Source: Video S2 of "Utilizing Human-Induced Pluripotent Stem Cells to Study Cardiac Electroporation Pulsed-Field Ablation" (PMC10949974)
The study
The authors grow circular sheets of beating cardiomyocytes derived from human induced pluripotent stem cells (healthy-control line), apply short high-voltage pulses (pulsed-field ablation, PFA) through two needle electrodes touching the sheet 0.5 cm apart, and use optical mapping to study the effects on electrical activity.

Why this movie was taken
It is the post-treatment recording of a sheet after standard monophasic PFA (20 pulses of 550 V, 100 µs each, at 1 per second); Video S1 is the baseline. The sheet is loaded with the voltage-sensitive dye FluoVolt and paced by point electrical stimulation. Colour reports membrane voltage: paler, whiter areas are more depolarized, darker orange less so; black is outside the sheet. Single panel. Blebbistatin is present in the solution. Sheets are about 0.5-1.5 cm wide. The camera records at 260 frames/s, but the movie's playback timing is not stated; no clock, scale bar, electrode or pacing-site marks are visible in the frames supplied.

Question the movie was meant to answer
After the pulses, what is the voltage state of different parts of the sheet, and where and how does the paced electrical signal travel?

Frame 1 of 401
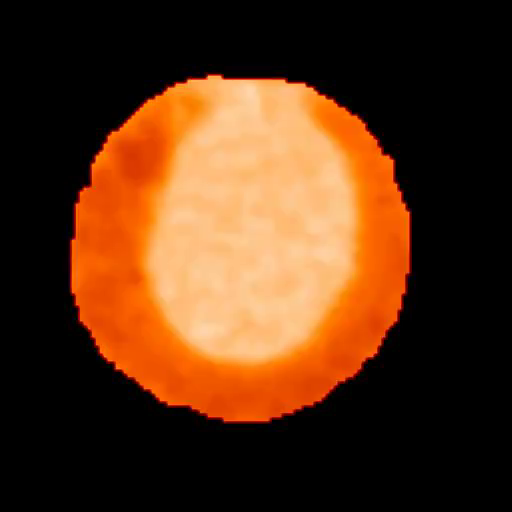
This sheet is a single electrical network of human iPSC-derived cardiomyocytes. Normally each paced cell opens its sodium channels, fires an action potential and passes current through gap junctions to its neighbours, so one stimulus sweeps the whole sheet as a wave. FluoVolt in the membranes reports that voltage, and blebbistatin blocks myosin so contraction does not distort the signal. PFA opens pores in the membrane; ions leak through them, and if the leak persists the cells lose their resting potential and their sodium channels stay inactivated. The experiment asks which cells remain excitable and what route the paced wave can take.

The sheet is now split into two voltage states. A large oval of cells is strongly depolarized and reaches the sheet margin through a short neck, while a horseshoe of cells around it sits at a more negative voltage. The oval is probably the electroporated zone between and around the needles, although one frame cannot exclude cells in an action-potential plateau; persistence through the paced beats would decide. The border grades over a narrow band, as expected if pore density falls with field strength and coupled cells share current. The tip of the horseshoe left of the neck is also pale, and could hold the last cells firing in an earlier beat. If the rim alone conducts, the wave must travel around the oval.

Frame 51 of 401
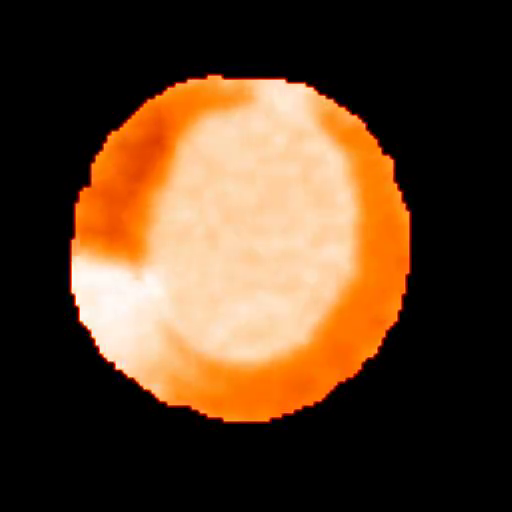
A paced action potential is spreading both ways around the surviving horseshoe. The pale rim tip left of the neck repolarized within a few frames, so it was ending an earlier beat and belongs to the excitable rim. After a rest, cells at the middle of the right margin fired first, near frame 30, so the stimulus is probably there. Excitation widened inward to the oval and split. A short front climbed the right arm and died at the electroporated neck about eight frames after the start, while a long front rounded the bottom and is now at the lower left, with a sharp edge facing unexcited cells. Each firing cell probably brings its neighbour to threshold through gap junctions. The right flank has already repolarized, so those cells can complete an action potential, and refractoriness behind the fronts keeps them moving forward.

The oval stays depolarized throughout, about three-quarters of the way from the rim's resting brightness to its peak, and the fronts bend around it. This argues against a plateau and fits persistent leak with inactivated sodium channels, making it a conduction block.

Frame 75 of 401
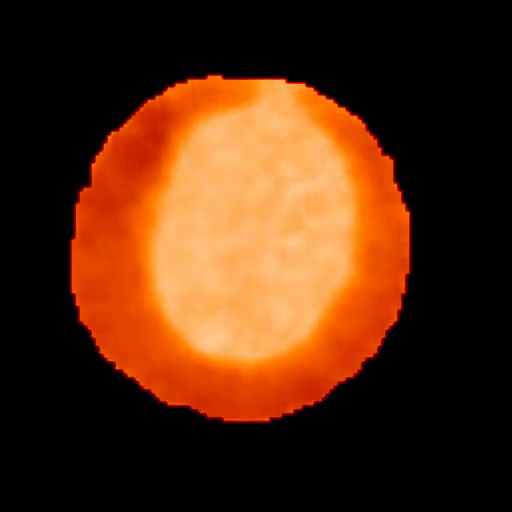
The paced wave has completed its circuit of the horseshoe and died at the top, where the electroporated zone meets the sheet margin. Cells up the left flank fired in order, then those at the upper left, and last the tip of the rim beside that zone, about 34 frames after the first cells at the right margin. No new firing appears on the far side, although the right arm there had long since repolarized, so the depolarized neck blocks conduction and prevents re-entry on this beat.

Next to the oval, rim cells fire later and repolarize sooner than outer cells on the left. Residual depolarization probably inactivates some of their sodium channels, slowing and shortening their response. The whole rim then returns to a negative voltage, while the oval does not, which further supports persistent leak. Darkening of both regions together is probably illumination or baseline flicker.

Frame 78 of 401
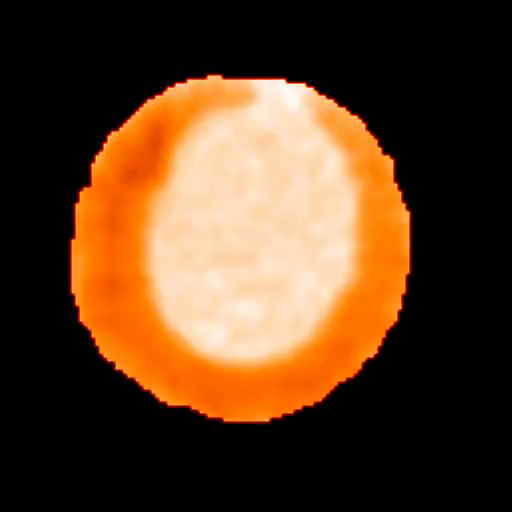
The sheet is in electrical diastole and no new beat has begun. The oval and the whole horseshoe pale together within three frames, with no travelling order. Leaky cells whose sodium channels are probably inactivated should not fire in step with distant rim cells, so this is most likely a flicker in illumination or baseline rather than an action potential.

The outer edge of the neck pales more than the oval, but no front leaves it in either arm. That edge exaggerates shared brightness changes, so its paling is not good evidence that cells there are firing. Voltage is best judged by regional contrast, and by that measure the oval remains the more depolarized region while the rim, including its tip on the left of the neck, stays at rest.

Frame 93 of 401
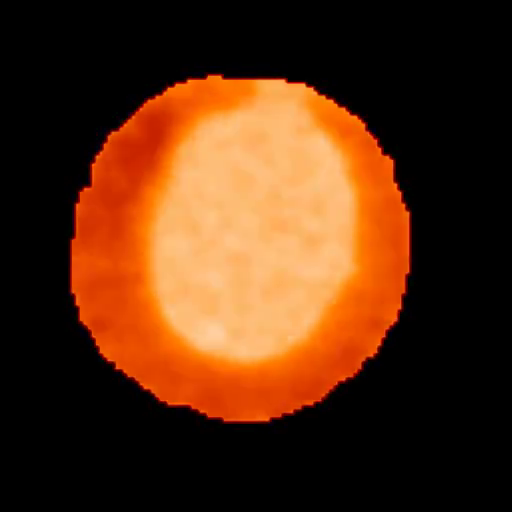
The excitable horseshoe is in electrical diastole: its cells have repolarized and are waiting for the next stimulus, with no front moving along either arm. The electroporated oval gets no such recovery. It stays clearly more depolarized than the rim, and its border and the neck reaching the sheet margin hold their position. Persistent leak, rather than a long plateau, remains the best explanation, with sodium channels there probably still inactivated. A narrow band of intermediate voltage along the border fits resting rim cells and leaky cells sharing current through gap junctions.

Oval and rim brighten and darken together, ending darker, so the change is probably baseline or illumination flicker rather than hyperpolarization. The paling at the neck faded with it, without launching a wave. The upper left rim stays darkest, perhaps because its cells rest most negative, though uneven dye signal could look the same.

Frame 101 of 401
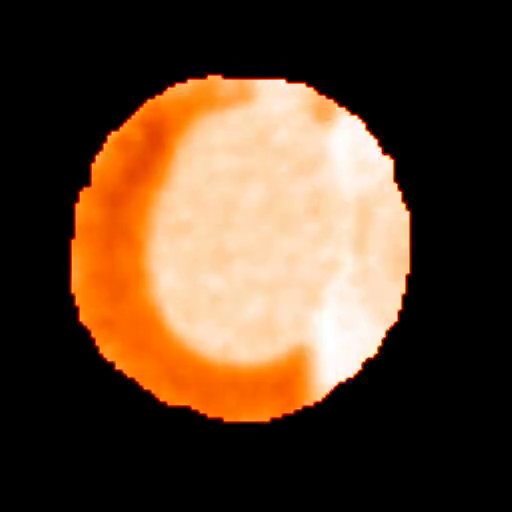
A new paced beat has started in the rim at the middle of the right margin, the same place as the last one, which makes it the likely pacing site. Cells there depolarize first, and the patch widens until it meets the electroporated oval. Blocked from crossing it, excitation splits into two fronts: one runs down to the lower right, the other climbs toward the neck, where only a small pocket of rim cells is still unexcited. Each front probably advances as firing cells pass current through gap junctions to rested neighbours. The left arm has not fired yet.

Cells near the starting site are already less depolarized than those just behind the fronts, so early repolarization has probably begun. It is most marked in a strip beside the oval, as expected if residual leak weakens or shortens the response. The oval itself fires no action potential; its paling matches the shift across the unexcited rim, so it is probably baseline or display flicker.

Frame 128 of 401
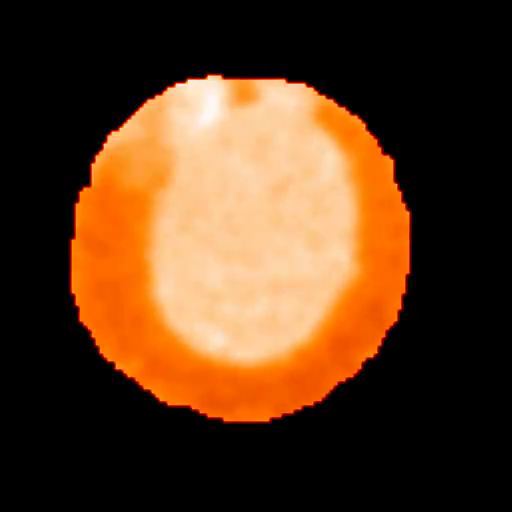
The second paced beat follows the same route as the first, so the injury is probably setting the sheet's conduction pattern. The short wave up the right arm reaches the electroporated neck and dies. Resting cells just across the neck stay negative until the long wave comes around the bottom and up the left arm at a fairly steady pace, about 26 frames later. That lag between close neighbours is good evidence that the neck blocks current; its leaky cells probably have too few available sodium channels to relay it.

In the upper left, cells along the outer margin fire before those beside the oval, although the inner path is shorter. Conduction is therefore slower at the border, probably because partial depolarization reduces sodium current there or the oval draws current away.

Most of the rim has repolarized behind the wave. Only a small pocket left of the neck remains unexcited, and the oval still neither fires nor recovers.

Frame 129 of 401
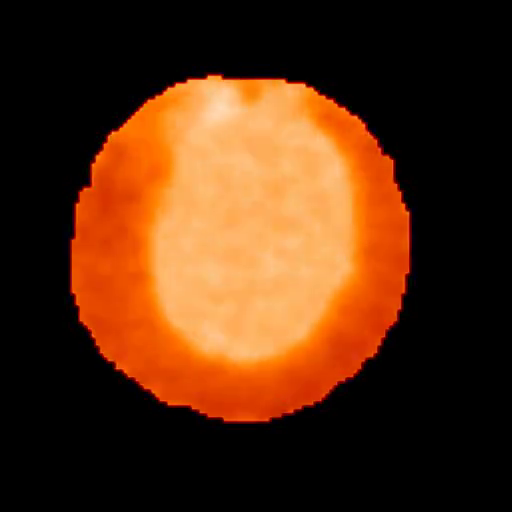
The paced wave is in its last steps. The brightest cells have shifted toward the electroporated neck, and the pocket of resting cells there has narrowed from its left side, so the front is probably still creeping into it, cell to cell. The front looks weaker than a moment ago, even allowing for the overall darkening, as expected if these border cells have fewer available sodium channels and lose current to leaky neighbours. No new firing appears beyond the neck.

Behind the front, the upper left rim has lost most of its extra depolarization and now nearly matches the rest of the resting rim. Its cells are completing repolarization, probably through potassium currents, with recovery following the order of firing.

The large darkening of the lower right rim is not a beat: the oval darkens in the same step and the contrast between them holds, so baseline or display drift is likelier than hyperpolarization. The oval remains depolarized relative to the rim, with its border unchanged.

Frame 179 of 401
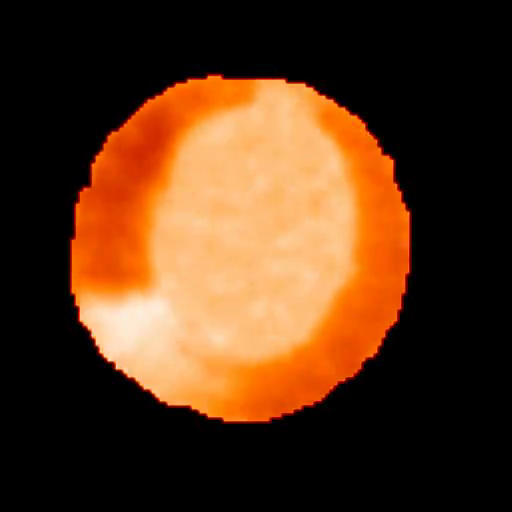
A third paced beat is taking the same detour, so the injury still dictates the route. Rim cells at the middle of the right margin fire first, matching both earlier beats and strengthening the case for the pacing site there. The short front again climbs the right arm and ends at the electroporated neck. The long wave rounds the bottom and reaches the lower left, with a steep front facing rested cells in the left arm. Behind it the right and lower rim has repolarized, soonest beside the oval, where residual leak probably shortens the response.

Before this, the second wave finished its last step: the rim tip left of the neck fired and recovered within a few frames. Its depolarization faded across the neck's left edge and was not detectable at the neck's centre, and no wave entered the right arm, although those cells had already repolarized. The graded fade fits passive current spread into leaky cells, though optical blur could look the same. Either way, too little current probably crosses to excite the far side.

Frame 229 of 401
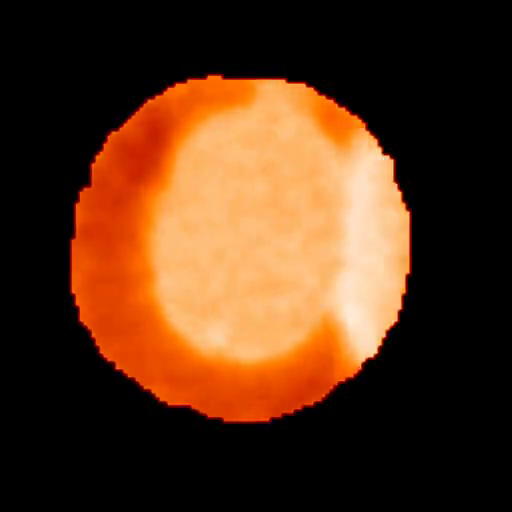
The third paced beat has died at the electroporated neck and a fourth has begun from the right margin. Matching phases recur every 65 frames, so the excitable rim is probably following regular pacing one-to-one. The third wave climbed the left arm along its outer margin first and excited the rim tip last. The right arm across the neck, already repolarized, stayed at rest. Refractoriness is therefore an unlikely reason for failure; current lost into leaky neck cells fits better. The rim then rested.

Now both new fronts lead along the outer margin, while cells beside the oval remain unexcited in a wedge at the lower right and a pocket toward the neck. Because the beat starts at the margin, outer cells there would lead even without slow conduction, so this lead is weaker evidence for border injury than the one on the left. The margin cells that fired first are already losing depolarization. The oval still shows no beat or recovery.

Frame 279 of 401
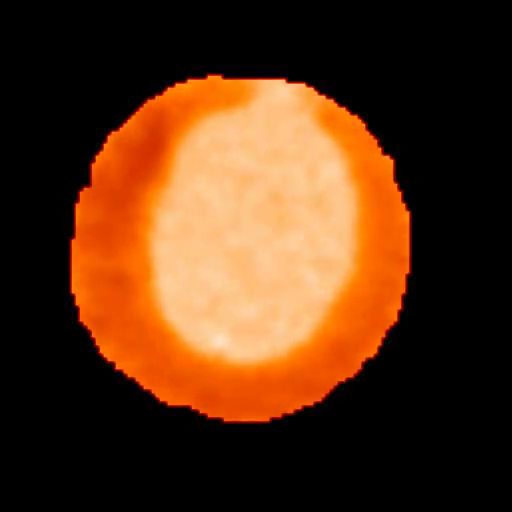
The excitable horseshoe has carried the fourth paced beat to its dead end at the electroporated neck and is back in diastole, so four beats have now taken the same route. The front was nearly straight across the lower left, then slanted forward along the outer margin in the upper left and left a wedge of late cells beside the oval. Border cells thus fall behind progressively as the wave climbs, perhaps because residual leak slows them all along the left arm.

The right arm had repolarized before the front was halfway round, and the whole rim now rests. The excited stretch is thus shorter than the horseshoe, so a wave crossing the neck would probably find recovered cells and could re-enter. The neck's block most likely prevents that.

The oval again shows neither beat nor recovery, and its border holds, consistent with persistent leak.

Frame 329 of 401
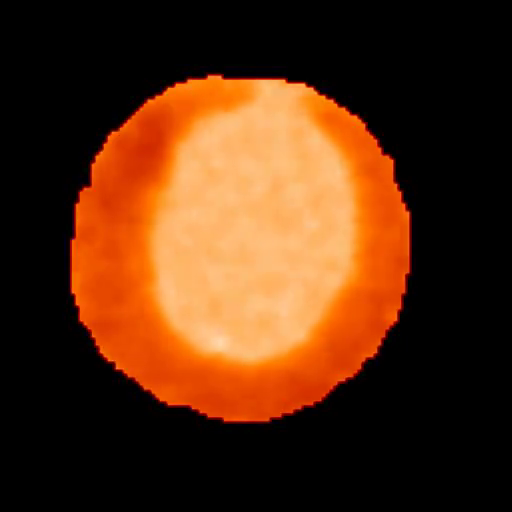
The horseshoe has carried a fifth paced beat through its whole circuit and is back in diastole, one cycle after the fourth, so one-to-one capture continues. The right flank fired first. The short front left a small unexcited pocket beside the electroporated neck before ending there, while the long front rounded the bottom and climbed the left arm, margin slightly ahead. Neighbours probably recruited one another through gap junctions.

Recovery also differs across the left arm. Cells beside the oval had repolarized farther up the arm than those just outward, although the front reached them slightly later. Their action potentials are therefore shorter, about five frames at half height against seven to eight in mid-rim, as expected if leak or current exchange with injured cells weakens the response.

The right arm rests again with no wave emerging from the neck, and the oval still neither fires nor recovers.

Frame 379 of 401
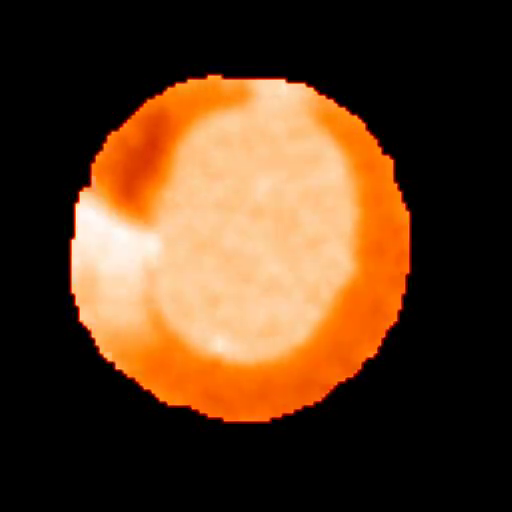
The horseshoe has captured a sixth paced beat. After diastole, a small group of cells at the very edge of the right flank depolarizes first, as on every earlier beat, so the stimulus is probably there. Those cells then excited the whole right arm. The short wave ended at the electroporated neck and that arm repolarized, while the rim tip across the neck stayed at rest.

The long front reached the lower left at the same phase as on the earlier beats, so conduction through the rim has neither recovered nor worsened measurably. In the left arm the front now slants forward along the margin. Outer cells have the longer path yet lead, which strengthens the case for slow conduction beside the lesion. Behind the front, border cells have already repolarized while outer neighbours remain depolarized, so shorter border action potentials recur, consistent with leak or electrical loading by injured cells.

The oval, which neither fires nor recovers, remains probably inexcitable.

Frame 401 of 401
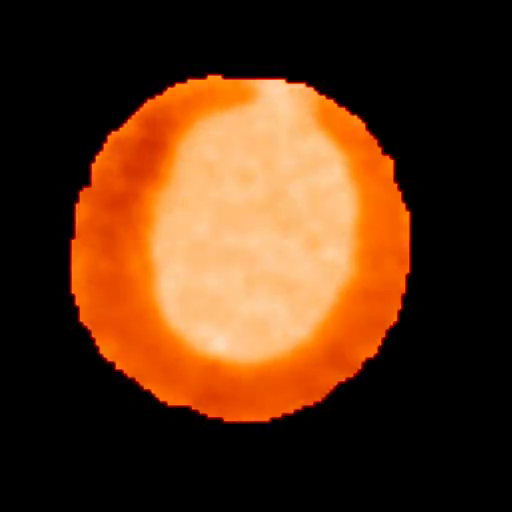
The horseshoe has finished its sixth paced beat and returned to diastole. In the upper left, the wave ran ahead along the outer margin, leaving a tapering wedge of resting cells beside the oval, and the brightest firing then moved inward and toward the rim tip. Healthier outer cells therefore probably recruit the slow border cells partly from the side, through gap junctions. Border cells lower on the arm again repolarized before cells just outward. An oval held between the rim's resting and peak voltages could explain both effects, by partly inactivating border sodium channels at rest and drawing current during the action potential.

The rim tip fired last, about 34 frames after the right margin as on every beat, and recovered within a few frames, while the rested right arm stayed quiet across the neck. The tip's depolarization again spread no farther than the neck's near edge.

Over six beats the oval never visibly fired or recovered, and its border did not measurably move, consistent with persistent leak. The recording cannot show whether these cells later reseal or die.

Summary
Cardiomyocytes in this sheet normally relay a paced action potential through sodium channels and gap junctions. After PFA, a large oval reaching the upper margin stays bright, probably depolarized by persistent membrane leak that inactivates sodium channels. A horseshoe of surrounding cells remains excitable. Frame 1 catches the tail of an earlier beat at the upper left. Six paced beats then recur every 65 frames. Playback timing is unstated, so I give no seconds; at one movie frame per camera frame, half-height action potentials would last only about 30 ms, so frames were probably skipped. Each beat starts at the right margin, the probable pacing site (onsets near 30, 160, 355). A short front climbs to the electroporated neck and dies, while a long front rounds the bottom (51, 179) and climbs the left arm. It ends left of the neck about 34 frames after onset (75, 129), and the rim then rests (93, 279, 401). The oval neither fires nor recovers visibly, and its border does not measurably move. Whole-sheet brightening and darkening, including the paling at frame 78, is probably illumination or baseline flicker.

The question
The movie answers the route clearly and the voltage state partly. The oval remains more depolarized than the resting rim between beats (93, 279, 401), which argues against a long plateau. The baseline recording (Video S1), paced at the same 65-frame cycle, has no such pale oval, and its wave crosses the whole sheet from the right in about 17 frames. The detour therefore takes twice as long, although mid-rim cells still conduct at about the baseline speed. Failure at the neck shows best at 128–129, where cells across it fired long before the left tip, and after each late arrival, when the rested right arm stayed quiet. The oval sits about three-quarters of the way from the rim's resting brightness to its peak. In electroporated excitable S-HEK cells, sustained depolarization near 0 mV also gives a smaller signal than an action potential, and the cells can recover [PMC12223188]. FluoVolt brightness is uncalibrated, and changed dye uptake after the pulses could contribute. Leak and sodium-channel inactivation are inferred, the pacing site is unmarked, and reversibility is untested.

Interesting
On the left, cells beside the oval fire later and repolarize earlier than outer cells (128, 379, approaching 401). Their action potentials last about five frames at half height, against seven to eight in mid-rim and eight to nine at baseline. A partly injured border could slow conduction and favour arrhythmia. I am fairly sure of the pattern, less of the cause. Gap-junction block and microelectrodes would separate leak from electrical loading.

The oval is nearly uniform with a narrow edge, although fields between needles should vary. Cells may settle at one depolarized potential above a threshold field. Display saturation is unlikely, because firing rim cells shine brighter than the oval, but spatial smoothing could hide detail. My confidence is low to moderate. Microelectrode recordings across the edge, pore-entry dyes and varied pulse voltage would test it.

The right arm is already rested when the long wave reaches the neck. Partial resealing might therefore let the wave through and permit re-entry. Such sheets can sustain re-entry: another movie of the paper (Video S3, treatment not stated here) shows a rotating wave with a cycle of about 26 frames. The rested state is clear; re-entry in this sheet is speculative. Longer recordings, pacing from both sides of the neck and premature stimuli would test it.

